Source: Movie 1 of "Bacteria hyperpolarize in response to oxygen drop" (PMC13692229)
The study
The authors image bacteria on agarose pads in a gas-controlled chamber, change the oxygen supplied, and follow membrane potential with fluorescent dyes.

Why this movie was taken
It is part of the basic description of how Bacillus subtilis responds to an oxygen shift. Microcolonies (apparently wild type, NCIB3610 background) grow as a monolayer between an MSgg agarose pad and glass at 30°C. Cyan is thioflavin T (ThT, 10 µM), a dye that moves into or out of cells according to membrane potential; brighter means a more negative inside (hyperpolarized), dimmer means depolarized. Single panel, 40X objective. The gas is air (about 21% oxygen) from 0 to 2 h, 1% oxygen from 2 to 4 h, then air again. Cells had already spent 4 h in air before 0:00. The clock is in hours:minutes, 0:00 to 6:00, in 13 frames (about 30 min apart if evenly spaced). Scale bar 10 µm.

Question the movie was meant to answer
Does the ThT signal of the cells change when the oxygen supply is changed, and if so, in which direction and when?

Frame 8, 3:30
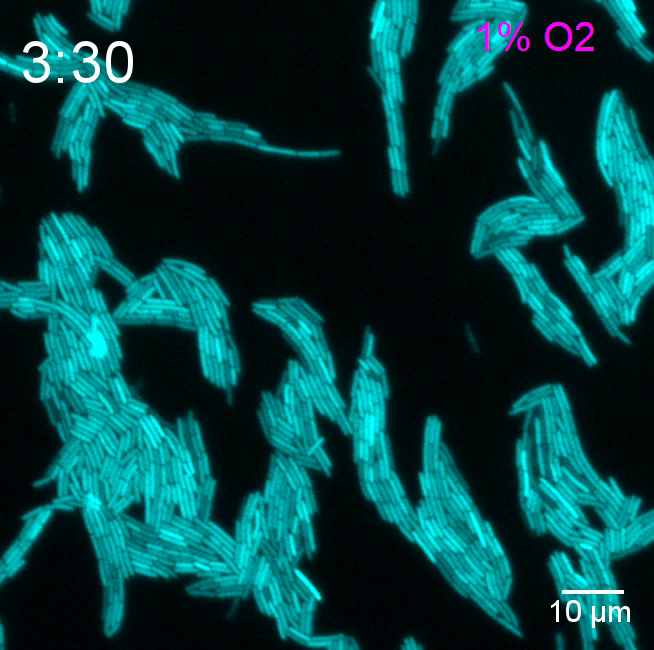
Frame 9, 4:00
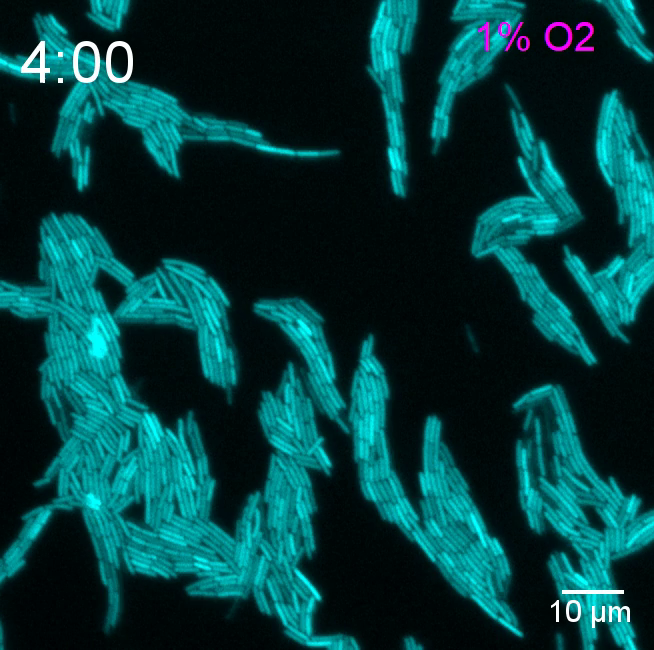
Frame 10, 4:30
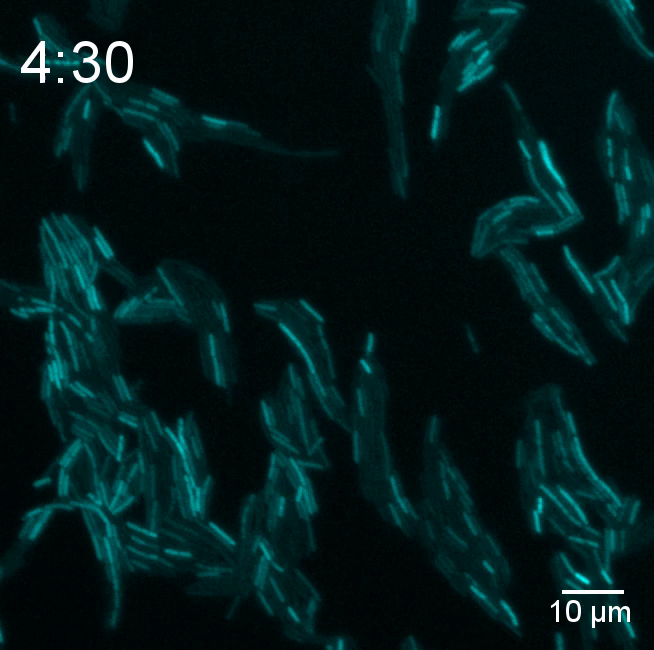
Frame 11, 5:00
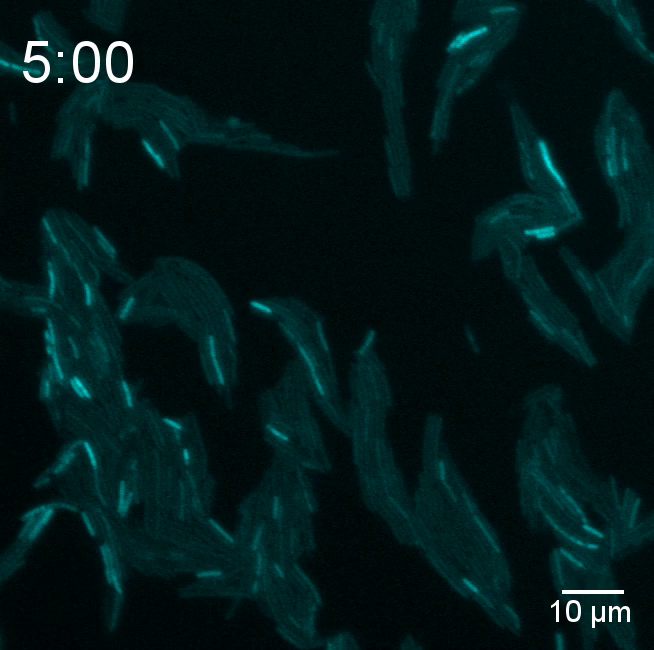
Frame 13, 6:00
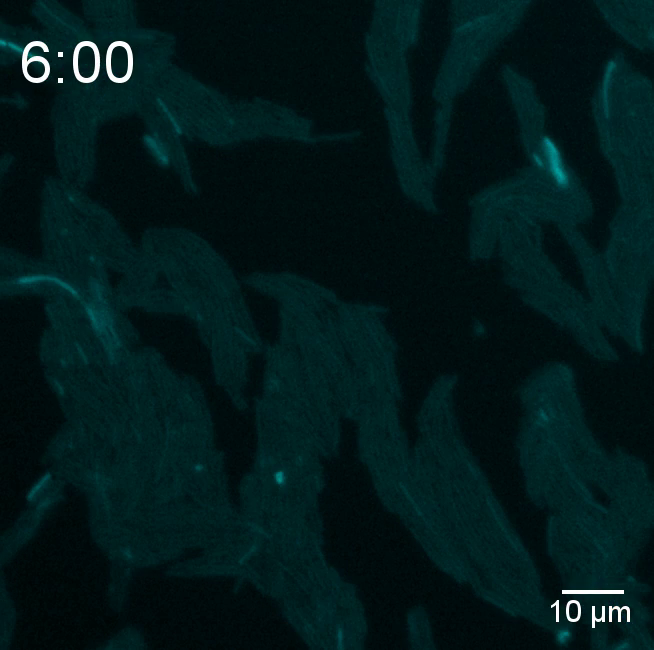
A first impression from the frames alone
Cells leave the hyperpolarized state at very different times, giving bright laggards beside nearly dark neighbours. Seen: at 4:30 clearly bright rods lie against dark ones at the same location, the bright fraction shrinks by 5:00, and few remain at 5:30. Brightness at 4:00 does not predict which cells lag. Inference: neighbours share nearly the same oxygen, so the exit looks like a cell-intrinsic, near all-or-none switch with variable delay rather than graded relaxation. Such heterogeneity could set who resumes growth first.

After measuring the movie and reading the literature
Bacteria leave low-oxygen electrical state at different times
In one field of Bacillus subtilis, 81 of 234 measured cells still had a clearly raised voltage-dye signal 30 minutes after air returned while most neighbours had dimmed, and these late cells tended to be those that were brightest one hour into low oxygen.

What cannot be settled comes first. This is one field, one dye and one frame every 30 minutes, in scaled video. Mechanism, lineage and regrowth are untested, and a test for an all-or-none switch came out against it.

When oxygen falls to 1%, cells brighten fairly uniformly with ThT, as the authors report. The return to air is different. At 4:00 measured cells vary little (CV 0.19). Thirty minutes after air returns the median has fallen from 153 to 35 units and the CV is 0.63. By a fixed threshold, 81 of 234 cells are still bright at 4:30, 18 of 175 at 5:00, 3 of 241 at 5:30 and 0 of 410 at 6:00. The first reader's observation is real.

It is not an obvious artefact. Cells did not drift measurably between 3:00 and 4:30, none measured was saturated, and a phase movie of the same field shows the bright rods as intact members of the monolayer. Few cells were bright before the shift, so permanently stained cells cannot supply 81 laggards, although one doublet is bright throughout.

The interpretation needs trimming. Brightness at 4:00 indeed fails to predict lag. Brightness at 3:00 does: about 10 of 52 cells in the lowest quartile and 29 of 53 in the highest are still bright at 4:30 (rho 0.40, block interval 0.25 to 0.53). The sign is the same in six of six colonies and survives correction for crowding. Delay is therefore not pure chance, but the effect is modest.

Several results cut the other way. The association fades to nothing by 4:00, and laggards had dimmed more between 3:00 and 4:00, so a stronger charge simply lasting longer is not enough. Crowding adds a little, and neighbours resemble each other. Laggards are slightly lighter in phase at 4:30, shorter and narrower, so altered cell state or segmentation bias remains possible. The within-colony share of variance, 88%, rests largely on one merged colony of 148 cells. A single broad distribution is not rejected (p=0.17) although a simulated mixture is detected. A few cells brighten again later.

The paper's text describes only a sharp mean decrease within 30 minutes and averages over cell area; its figure images could not be opened here. The nearest work I opened finds heterogeneous potentials and persistently polarized subpopulations in gonococcal colonies. What remains new is dispersed exit after re-oxygenation and its link to the earlier peak. The direct test is minute-scale ThT and TMRM over several fields, with lineages and a potassium reporter.

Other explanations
1. Local oxygen or crowding differences (about 20% as main cause). For: local cover rho 0.26 (p=7e-5), neighbour resemblance, regional part of the 3:00 association. Against: edge distance not significant (rho 0.12, p=0.07); cover keeps partial rho 0.18 after the 3:00 signal; the paper states oxygen crosses 75 um in seconds. Oxygen in the field was not measured here.
2. Cell-to-cell differences in dye binding, release or envelope permeability rather than voltage (about 18%). One dye only. The source's TMRM and DiSC3(5) data are population means. Not excluded, and it would also give a 3:00 association, though it should then persist at 4:00, which it does not.
3. Dying or permanently stained cells (about 4%). For: laggards are slightly lighter in phase at 4:30 and narrower. Against: before the shift at 2:00 only about 3% of 195 ROIs exceeded twice the median, far fewer than the 81 laggards; 1 of 81 laggard positions was bright at 2:00, though cells moved with growth after that; no measured cell exceeds 50 units at 6:00. One doublet bright from 0:00 to 6:00 is such a candidate and was seen by eye.
4. Stacking, focus, saturation, bleaching (about 3%). Against: equal 4:00 brightness, static cells, no saturation in measured cells, monolayer in phase except small dark clusters.
5. Renewed hyperpolarization explains a minority of late bright cells: one rod near the bottom centre is much brighter at 5:30 than at 5:00, up to 7 of 234 at 5:00.

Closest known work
Nearest, opened by passages: PMC9847958 (Hennes 2023). Single gonococci in young colonies have heterogeneous potentials uncorrelated between neighbours, a scattered subpopulation stays strongly polarized while most depolarize, and oxygen-linked hyperpolarization occurs. Different: species, TMRM, no imposed return of oxygen, and no earlier signal predicting exit. PMC6907856 (Zhai 2019, passages): B. subtilis biofilm cells show bimodal dye signal with neighbour and lineage correlation (0.17, 0.38); concerns participation in a signal, not exit delay. PMC5397407 (D. shibae, passages): fraction of highly polarized cells rises in anoxia and returns after re-aeration; endpoint fractions, cells not tracked. PMC13692229 (source, opened): same data, means only. PMC4822139 (title and opening only): E. coli regrowth timing varies and depends on history; no potential. Arjes 2020, cited by the source, was not found by my searches and not read. What is left as new: spread of exit times after imposed re-oxygenation of B. subtilis, and its association with the 1 h peak.

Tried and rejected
First segmentation included background noise and was discarded; two scripts failed on code errors. Strict bimodality: not established. Edge position: not significant. Regrowth of laggards: 18 matched, 4 bright, length ratio 1.006 vs 1.095, p=0.23, cannot tell. Length change 4:00 to 4:30: no difference in 109 matched ROIs, 42 bright, p=0.25. Twelve predictors were tried, so the weak ones (width, phase) may be chance; the 3:00 result (p=2.8e-10) survives that, but it was found after looking and has no second field to confirm it. Ten searches found no report of dispersed exit after re-oxygenation; they match only titles and abstracts in open PMC.

